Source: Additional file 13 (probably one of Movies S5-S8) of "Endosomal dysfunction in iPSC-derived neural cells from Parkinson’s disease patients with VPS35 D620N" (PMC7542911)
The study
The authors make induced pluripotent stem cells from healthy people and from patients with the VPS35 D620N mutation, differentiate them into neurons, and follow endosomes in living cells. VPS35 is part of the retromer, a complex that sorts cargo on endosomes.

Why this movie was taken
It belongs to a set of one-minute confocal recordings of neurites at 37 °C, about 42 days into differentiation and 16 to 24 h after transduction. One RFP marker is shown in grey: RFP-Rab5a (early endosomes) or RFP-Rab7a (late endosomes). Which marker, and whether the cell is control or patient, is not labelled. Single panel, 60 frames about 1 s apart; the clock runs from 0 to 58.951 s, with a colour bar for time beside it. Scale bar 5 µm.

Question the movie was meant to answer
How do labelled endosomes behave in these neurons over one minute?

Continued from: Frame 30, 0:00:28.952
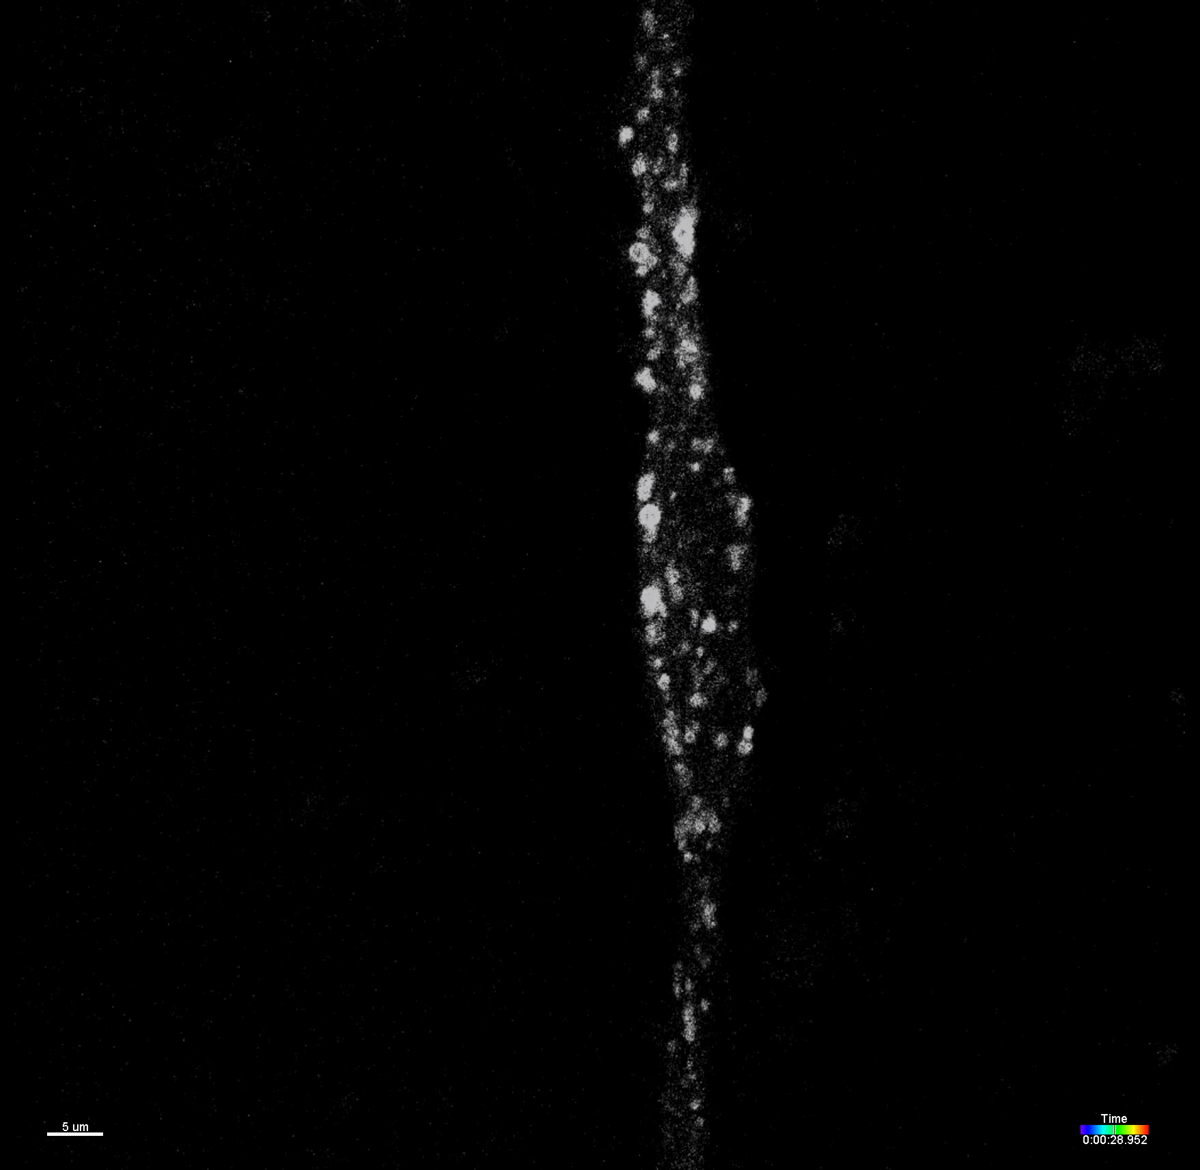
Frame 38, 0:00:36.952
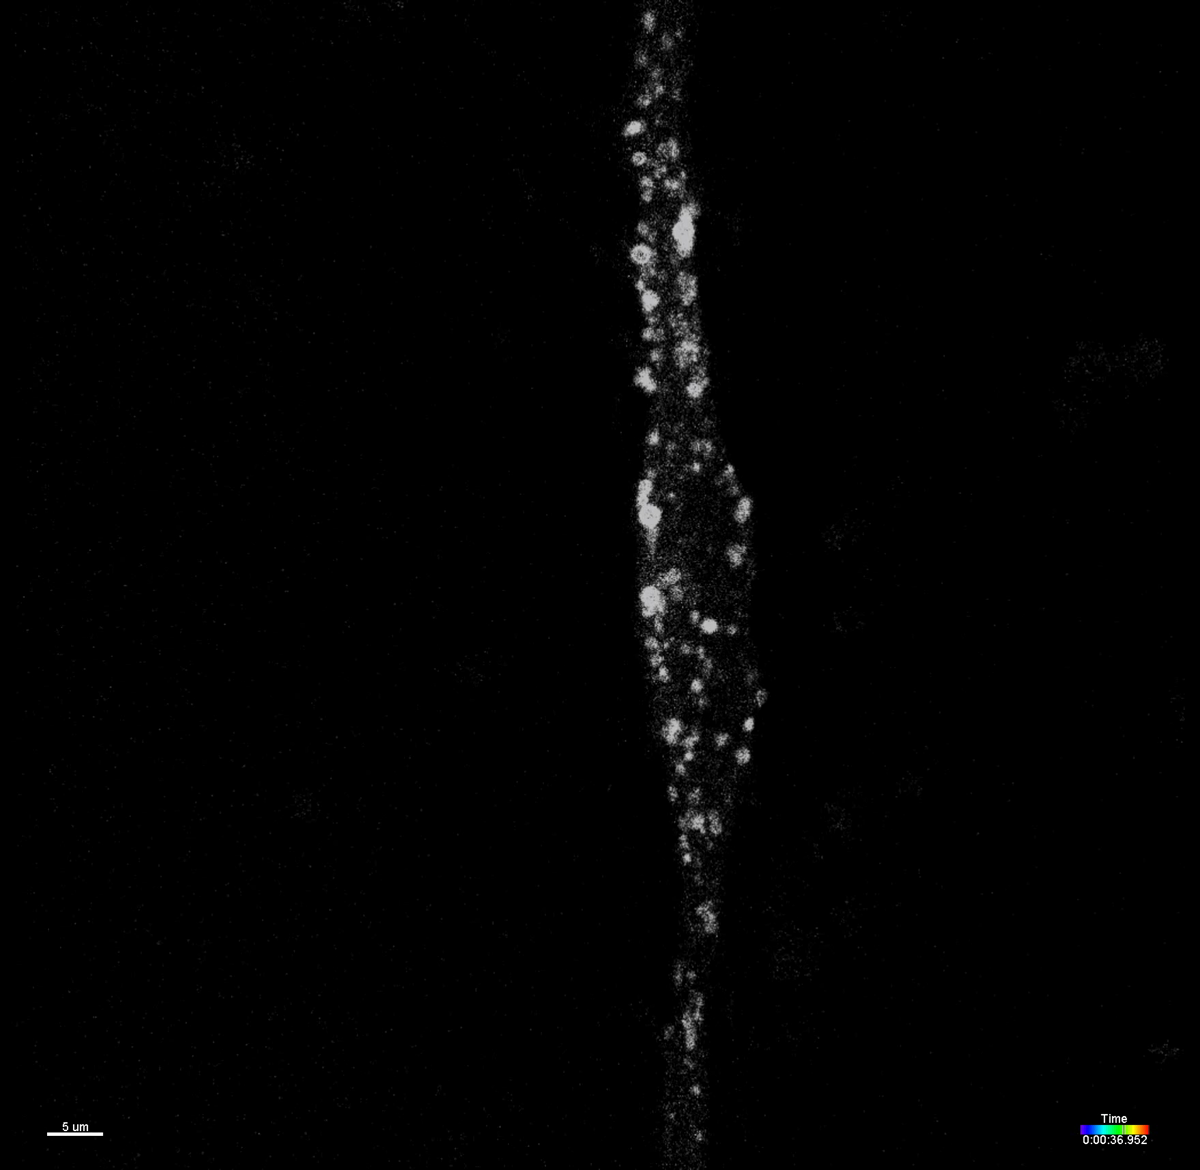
The neuron now separates the pair of endosomes on the swelling margin that had stayed in contact since about 19 s. The one nearer the thin end moves first, sliding just over 1 µm away within about three seconds. Its partner, the earlier long-distance runner, waits until the last second and then sets off about 1 µm the opposite way, toward the thick stretch. Their centres end nearly 3 µm apart rather than just over 1 µm. This argues against fusion and for reversible docking or a shared stopping point, with each endosome keeping its own motors.

On the opposite margin, an elongated cluster near the thin end of the swelling tightens into a compact body, another loose regrouping. In the thick stretch, the ring stands out cleanly as its close neighbours thin out, strengthening the case for a Rab-coated, enlarged endosome about 2 µm across; a smaller ring nearby looks similar.

One large endosome on the margin has carried a short stub since the start, and over the last few seconds this lengthens to a faint tail about 3 µm long toward the thin end. It could be a sorting tubule, of the kind retromer helps form elsewhere, or small endosomes lined up beside it. The largest bodies remain in place.

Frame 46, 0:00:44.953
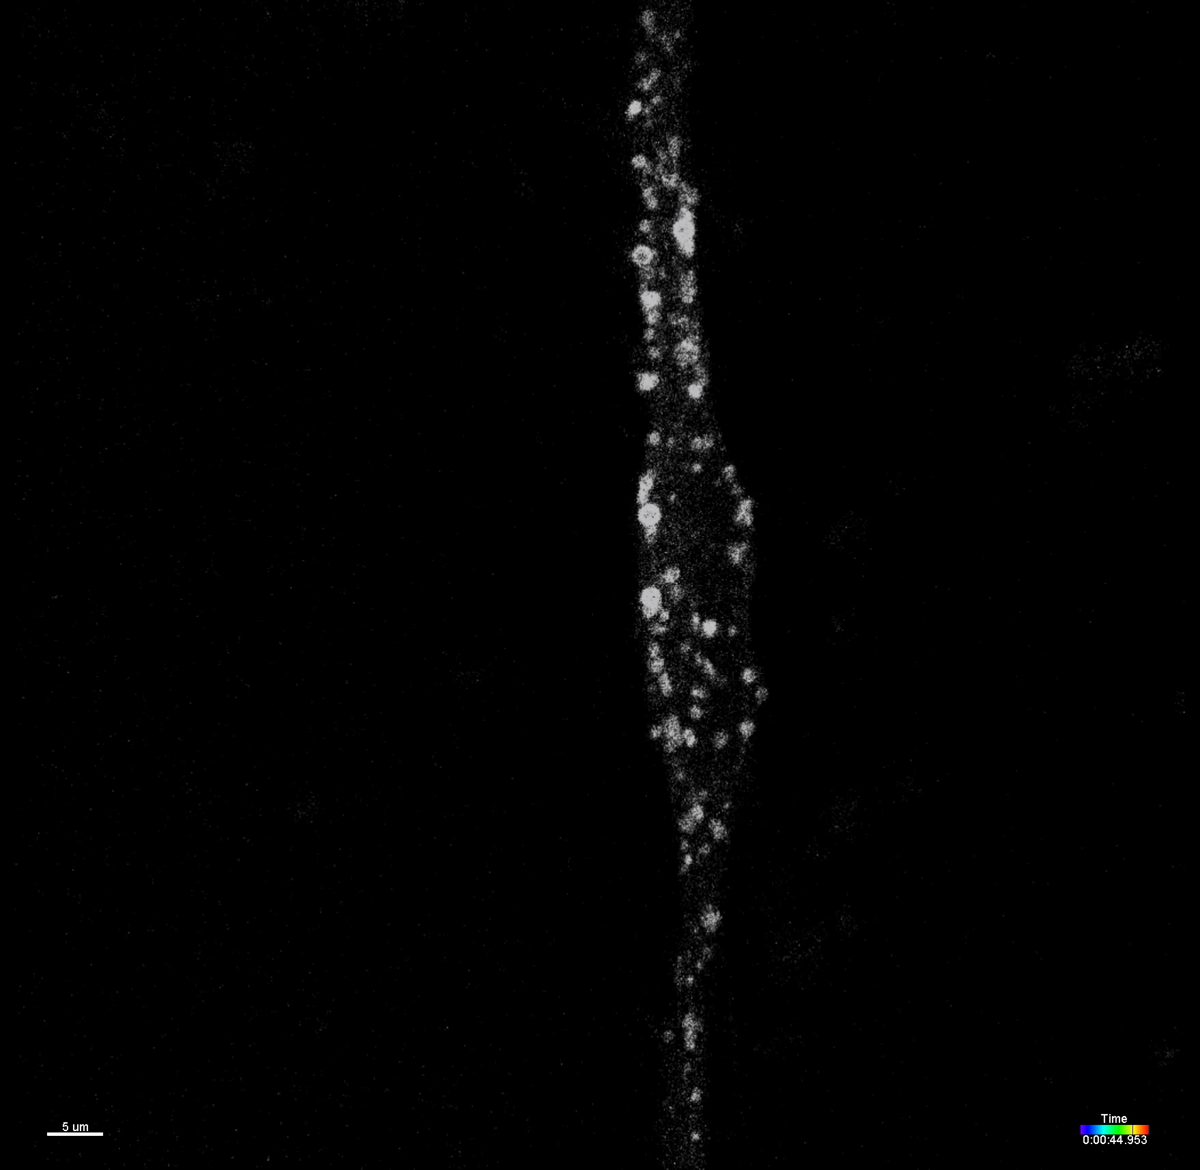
The neuron now draws several endosomes along both margins of the swelling toward the thick stretch. The pair that had separated both travel that way, so the one that edged toward the thin end has reversed. The leader covers about 4 µm, mostly by 40 s, pauses, then resumes, passing a faint stationary endosome. Its former partner follows about 2.5 µm, and the gap widens, so the two probably move on separate motors.

On the opposite margin, a small endosome, probably the same one throughout, creeps about 5 µm from the thin end's entrance to a cluster that barely moves. Large bodies hold position, which rules out bulk drift. A shared direction could mean one motor type dominates locally, but polarity is unknown.

In the thick stretch, one bright endosome moves nearly 2 µm away from the swelling, then stalls. The ring persists. The tail on the large body shrinks to a short stub with no visible carrier budding off, so a retracting tubule or departing neighbours both remain possible.

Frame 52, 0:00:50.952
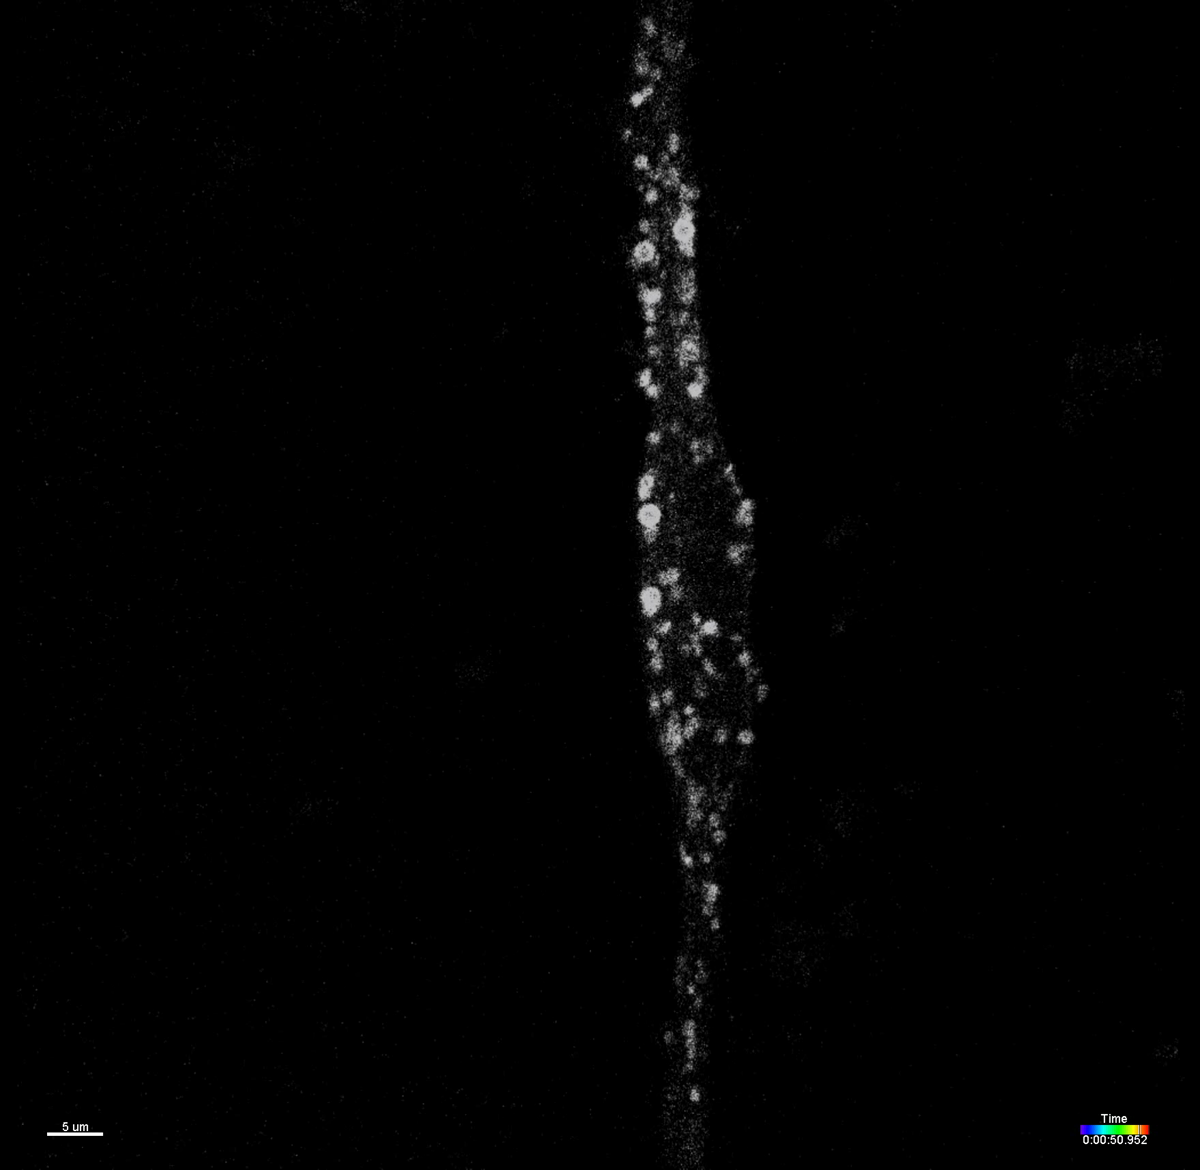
The neuron now sends the former partners on the swelling's margin in opposite directions. The leader creeps another 1.5 µm or so toward the thick stretch, while the follower holds still until about 48 s, then slips back just under 1 µm toward the thin end. Their gap widens to about 7 µm, so each endosome probably answers to its own motors. On the opposite margin, the small endosome that had crept from the thin end passes alongside the cluster and keeps going for over 3 µm, pausing beside another by about 50 s before starting back. Having covered nearly 9 µm since about 37 s, it makes one of the longest runs yet, and shows that the cluster neither captured it nor blocked its path.

In the thick stretch, a bright endosome draws out a short tail, and around 49 s a small dot comes away from that side and moves 2–3 µm toward the swelling. Budding of a carrier from a tubule would look like this, but so would a small endosome leaving a temporary contact.

Near the start of the thin end, the compact body that gained a visitor near 22 s elongates at about 50 s. Its brighter part then lies about 2.4 µm closer to the swelling, with a small spot left behind. Given the earlier arrival, separation of two docked endosomes is more likely than fission. The largest bodies and the ring barely move.

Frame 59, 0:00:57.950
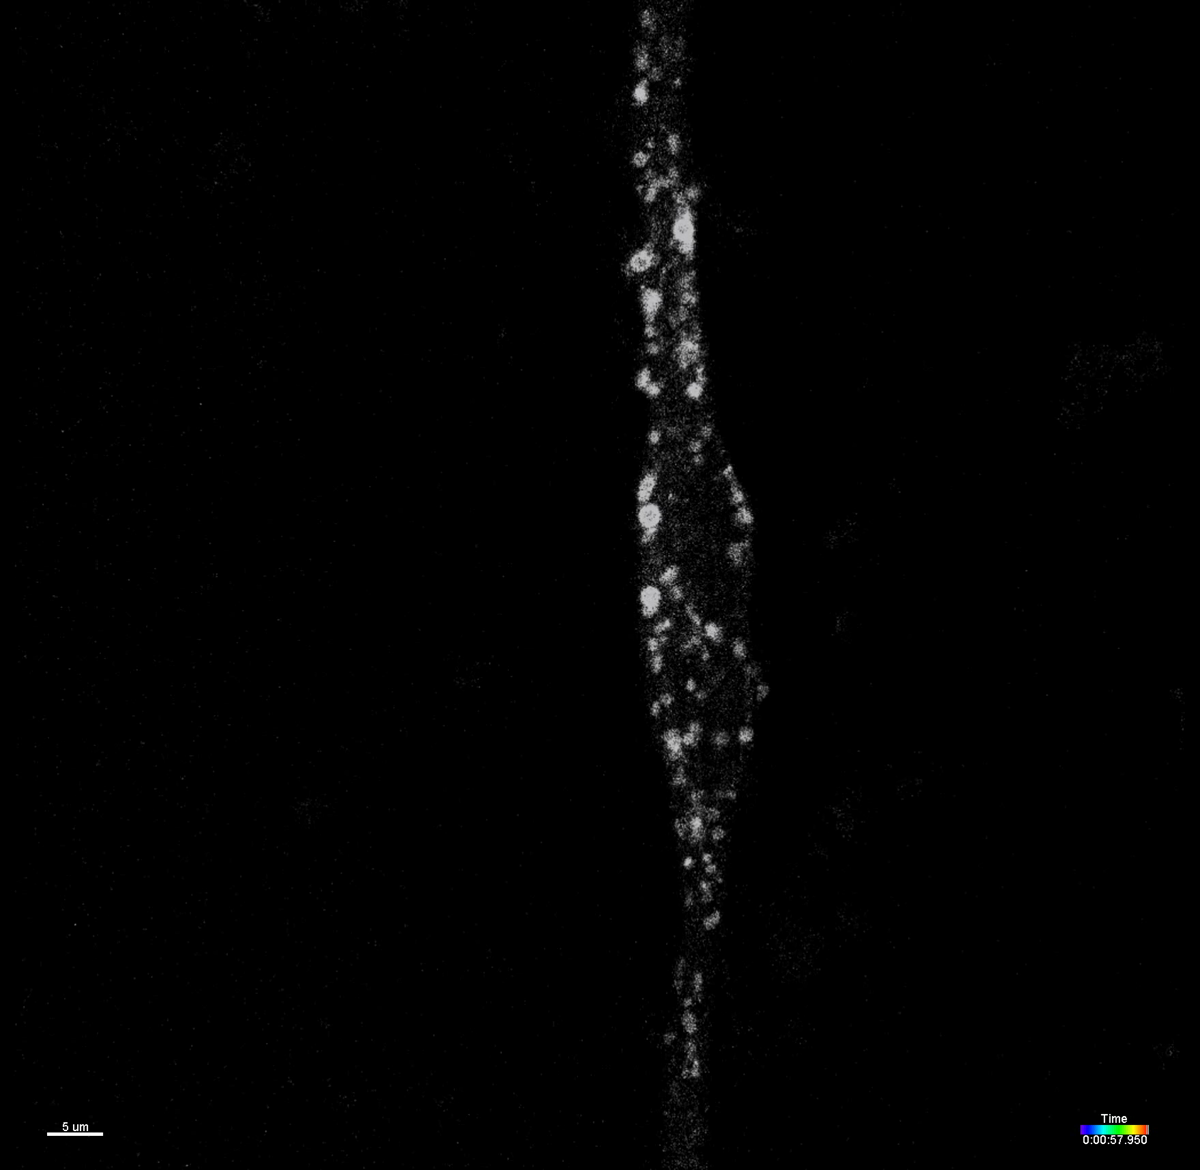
The neuron now shifts its Rab-coated ring in the thick stretch, which had barely moved before. The ring slides just under 1 µm toward the swelling late in the interval and becomes oblong. Motor pull could stretch its membrane, but a small endosome pressed against its side would look similar. Nearby, the small dot that came away from the tailed endosome returns to it by about 55 s, which favours reversible contact, or an unseen thin link, over a budded carrier.

Small endosomes keep making independent runs. On the swelling's margin, the small endosome that had passed the cluster goes back about 3 µm to its side by 53 s, then returns about as far toward the thick stretch. Another, inside the swelling, holds until about 54 s before moving about 2 µm toward the thick stretch. Far along the thin end, the bright endosome that had shuttled out and back comes another 2 µm or so toward the swelling and reaches the elongated body.

At the start of the thin end, the two parts of the body that split near 50 s stay apart. The left-behind spot keeps its place, while the other spreads and moves as much as 2 µm farther toward the swelling. The largest margin bodies remain in place, so over nearly a minute transport stayed selective, bidirectional and intermittent.

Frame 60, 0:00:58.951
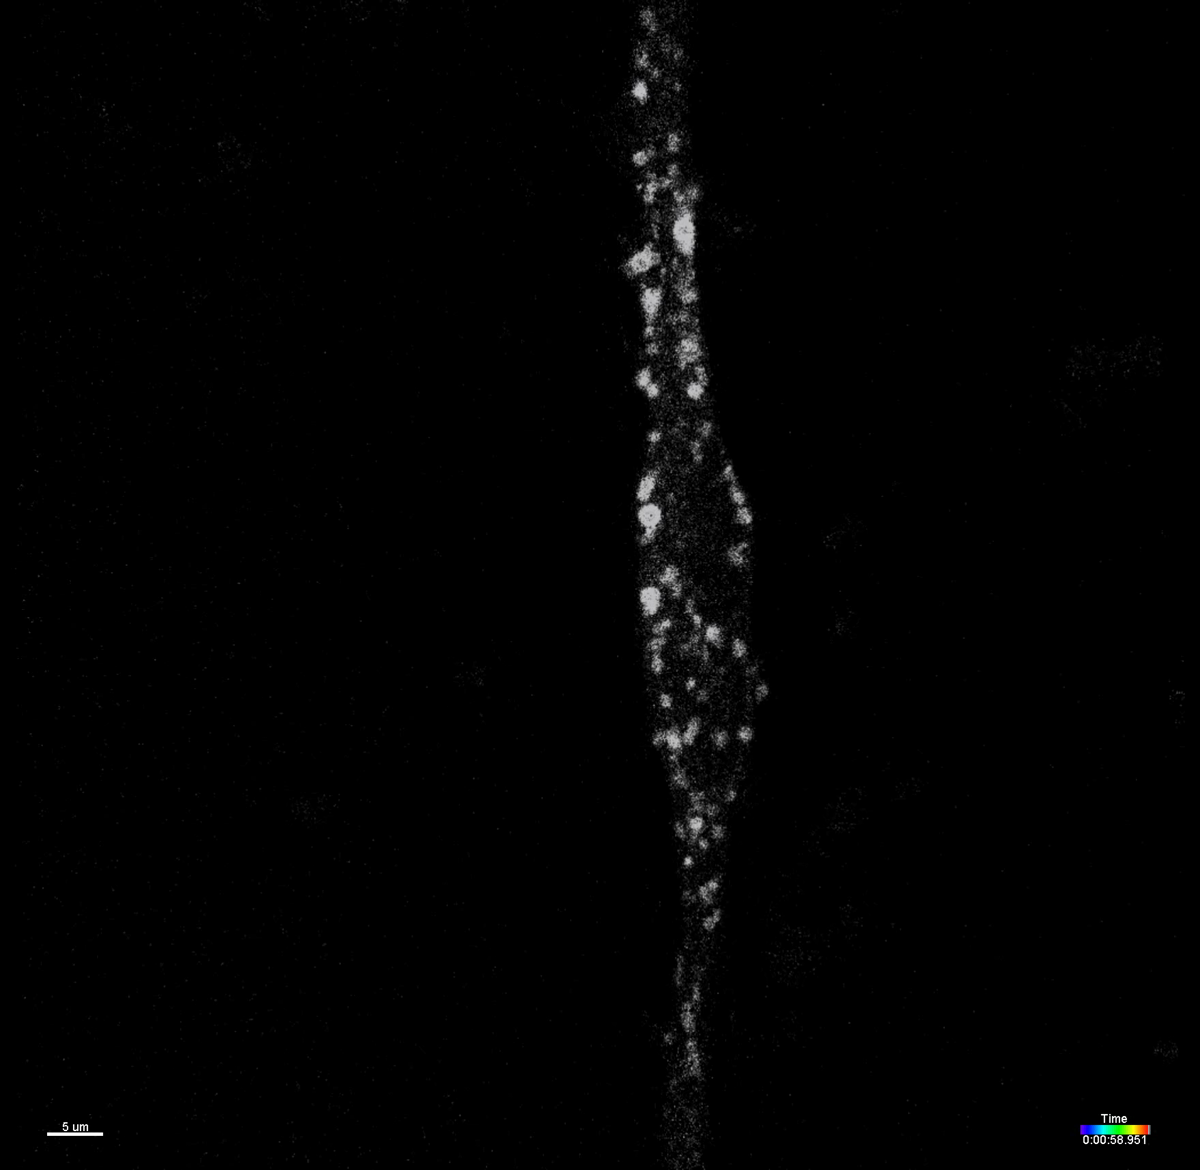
In the last second, the neuron makes one more fast short run while most endosomes hold still. On the swelling's margin near its taper, one of two neighbouring small endosomes disappears from its place, and a similar one appears about 3 µm nearer the thin end, against a larger, slower cluster. If they are the same endosome, it moved at about 3 µm/s, fast but plausible for a brief motor-driven burst; a change of focus is the alternative. Its visit to the same spot some six seconds earlier makes a real run more likely, and suggests that it shuttles along one track past the cluster. Its neighbour stays behind, so the two were not firmly joined. The earlier visit ended in departure, so renewed contact with the cluster need not mean docking or fusion.

At the start of the thin end, a few faint dots regroup over about 1.5 µm, but one-second sampling leaves their identities unclear. The large margin bodies and the shifted ring keep their positions, so the recording ends with the same pattern: a mostly parked population and brief, independent runs.

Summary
The neuron uses endosomes to sort material along its neurite. Rab proteins give these membranes their identity, and in neurons generally dynein and kinesin haul them along microtubules. Here most Rab-positive endosomes stay parked while a minority make separate runs, mostly of 1–5 µm and a few up to about 9 µm, broken by stalls and reversals. In the swelling, one endosome advances about 3.5 µm (mostly 10–13 s), pauses, then jumps nearly 2 µm near 19 s to meet a second that drifts back toward it. They stay in contact to about 29 s, separate by 37 s, both move toward the thick stretch by 45 s, and are about 7 µm apart by 51 s. On the other margin, a small endosome travels nearly 9 µm past a cluster and then shuttles to and fro. Far along the thin end, a bright endosome creeps out, returns about 8 µm toward the swelling between about 15 and 41 s, goes out about 3 µm and comes back. Rows of small endosomes close up and open again. A ring, probably an enlarged Rab-coated endosome, barely moves until it shifts just under 1 µm late on. The largest margin bodies hold position throughout, so motion is selective.

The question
In this neurite, the labelled endosomes are mostly stationary over one minute, with a minority, chiefly the smaller ones, moving intermittently and in both directions. Among about 100 that could be followed for 15 s or more in a rough count, some 70% shifted less than 1 µm overall; fast and crowded ones are undercounted. The 0, 28.952 and 58.951 s frames show the large bodies staying put. The 15.951, 20.952, 28.952 and 50.952 s frames show the pair's approach, contact and separation; intermediate frames show the bursts and pauses. Polarity is unknown, so direction cannot be assigned to dynein or kinesin; in dendrites, dynein can drive late endosomes both ways [PMC10035078]. Rab and genotype are unlabelled, but by elimination against the companion movies this is probably RFP-Rab7a in a healthy control. One control neurite by itself says nothing about the effect of VPS35 D620N.

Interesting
1. Large bodies stay parked on the swelling's margins while neighbours move. They may be tethered, held by opposing motors or physically confined. The immobility is clear; its cause is not. Co-imaging microtubules and actin, with brief depolymerisation of each, would help separate these.

2. Endosomes touch for ten seconds or more, then part. The margin pair does so; another pair joins and parts twice; and at the start of the thin end a body that gains a visitor near 22 s splits near 50 s. This fits reversible docking or a shared stopping point. I am fairly confident the margin pair did not fuse completely, but brief content exchange is possible. Loading separate endosomes with differently labelled cargo and imaging faster would test for mixing.

3. A ring about 2 µm across persists, and a large margin body carries a short stub that lengthens to about 3 µm near 37 s and shrinks again. Elsewhere, a bright endosome draws out a tail from which a small dot comes away near 49 s and returns by 55 s. Enlarged endosomes with sorting tubules are possible, but overexpression or visiting small vesicles could explain these. I am moderately sure of the ring and unsure of the tubules. Endogenously tagged Rab and VPS35, imaged fast and at super-resolution in control and patient neurons, would test this.

